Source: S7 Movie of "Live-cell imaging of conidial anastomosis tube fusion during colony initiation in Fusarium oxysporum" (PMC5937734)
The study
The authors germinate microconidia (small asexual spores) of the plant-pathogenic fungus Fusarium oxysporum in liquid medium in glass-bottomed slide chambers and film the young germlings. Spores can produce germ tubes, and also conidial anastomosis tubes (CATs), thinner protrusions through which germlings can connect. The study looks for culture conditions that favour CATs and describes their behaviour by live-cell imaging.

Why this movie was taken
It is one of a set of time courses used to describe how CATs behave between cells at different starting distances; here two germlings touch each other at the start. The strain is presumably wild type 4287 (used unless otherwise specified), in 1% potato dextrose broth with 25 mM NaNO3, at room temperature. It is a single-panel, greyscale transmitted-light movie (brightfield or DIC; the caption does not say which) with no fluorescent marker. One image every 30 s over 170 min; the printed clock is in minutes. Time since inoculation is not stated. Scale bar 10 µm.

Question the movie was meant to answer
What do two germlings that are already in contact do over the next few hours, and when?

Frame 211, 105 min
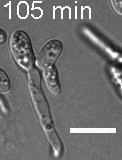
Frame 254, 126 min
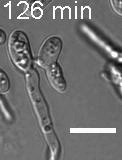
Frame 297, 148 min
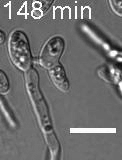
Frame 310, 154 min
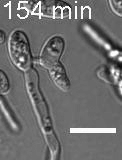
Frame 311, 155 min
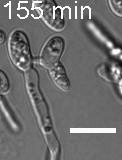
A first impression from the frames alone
Cells already stuck together appear to be pushed apart by a link that lengthens between them. In the frames, the smaller spore's base backs away while the connection is kept, the link reaches nearly 2 µm and then stops. The larger spore also ends up slightly displaced away from its partner, mostly around 102-112 min. CATs are usually described as growing across a gap and then touching. Here contact and adhesion come first and extension follows, which brings the cells no closer. Inference: a CAT growing with its tip already docked would exert a pushing force. Another possibility is a peg that failed to breach the partner's wall at once, so that continued tip growth lifted the cells apart. Passive stretching of an adhesive tether is a further alternative.

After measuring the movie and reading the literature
Touching fungal germlings pushed apart by growing bridge
Two fungal germlings that already touch move about one and a half micrometres apart while a bridge between them lengthens, as the source paper already says in its text and in this movie's own caption.

The mechanism cannot be proved here: there is no new-wall label, no force readout and no dead or non-fusing pair. What follows is one pair, measured, and three similar pairs judged by eye.

Two Fusarium germlings lie in contact for over 100 min. Between about frame 225 (112 min) and 290 the base of the smaller one backs away from the larger spore while a narrow walled link stays attached to both. The wall-to-wall reading is flat at about 0.4 µm while they touch, then 1.0 µm at frame 240, 1.6 at 270 and 1.84 at 297, where it stops; plateau scatter is about 0.01 µm. A second reading gives 1.46 µm of widening and no negative step in 19. Both edges belong to the cells, so drift cannot make it. No frozen or strongly jumping frames fall in the interval.

One part of the first reading fails. The larger spore does shift by about 0.56 µm, but mostly before the gap opens, while the smaller germling is swinging back against it. During lengthening the smaller cell's edge moves 1.20 µm and the larger cell's wall 0.09 µm, which is within landmark shift. Different anchorage is an inference.

The best explanation, about 0.75, is a conidial anastomosis tube growing with its tip already docked. Slow, unreversed, saturating extension favours it. Against it, the largest step, 0.30 µm in about 2 min, comes at the start, and link thinning could be measured only after frame 270, when most extension was over, so a stretched bridge is not excluded. Continuity between the cells is not visible, so a stalled fusion peg is also possible.

Similar events occur in 2 of 3 other movies opened: two pairs in S2, one with a sudden pivot and one with a partner that also moves, and one in S6. S8 is unclear. Touching pairs that stay together were not counted.

The source paper already says that in three instances touching germlings were pushed apart as one or both CATs grew between them, cites this movie, and repeats it in the caption. Fig 9 includes three pairs at zero distance. Figs 2, 7, 8 and 11 do not show this pair. Searches and keyword reads found no other description, within open-access text. The finding is correct but reported, and scores low.

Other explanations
(1) The smaller cell was moved by something else (its own swinging, drift in the medium) and drew out a tether or soft bridge: about 0.15. FOR: it swings through large angles before and during the event; the early 0.30 µm step; a sudden pivot in an S2 pair. AGAINST: never reverses, slows and stops. Link width, which should fall on stretching, was steady at 1.7-1.8 µm outer edge to outer edge in frames 270-340, but readings before 270 locked on another edge, so thinning during the main extension is NOT excluded. (2) A pre-existing link revealed as the tilted germling turned into focus: about 0.08. FOR: its tail is out of focus early. AGAINST: frames 205-225 show the contact in focus without a gap. (3) A fusion peg that failed to breach the partner, lifting the cells: a version of the best explanation, not separable because continuity is not visible. (4) Drift of stage or registration: <0.01, the gap is measured between the cells.

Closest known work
PMC5937734 (source, passages read): same movie, same claim, same mechanism, 3 instances; lacks a time curve and which cell moves. PMC8139932 (Verticillium dahliae CATs, opened, passages read): tubes grow, meet and fuse, with cytoplasmic transfer about 20-30 min after contact; displacement not mentioned in those passages. PMC7477884, PMC3271119, PMC8306183, PMC8780837 (opened by keyword only): no mention of germlings pushed apart found. PMC3068686, PMC4238974 and other hits: abstracts only, not opened. What is left as new is only the time curve and the one-sidedness, in one pair.

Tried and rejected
Single-reference tracking of both cells scored poorly. Chained tracking was unreliable on the turning small germling (score down to 0.30) and not used for it; wall edges were used instead. The S2 centroid tracker stuck at its seed; segmentation merged touching cells early, so the S2 starting distance is by eye. Link width before frame 270 locked on another edge. The reader's link between the larger cell's shift and the lengthening is rejected on timing. Correction to my first draft: the frame differences in a check did not wrap; the minus signs came from sorting, and the ranking stands. I also withdraw 'parallel walls without thinning' as evidence against stretching.

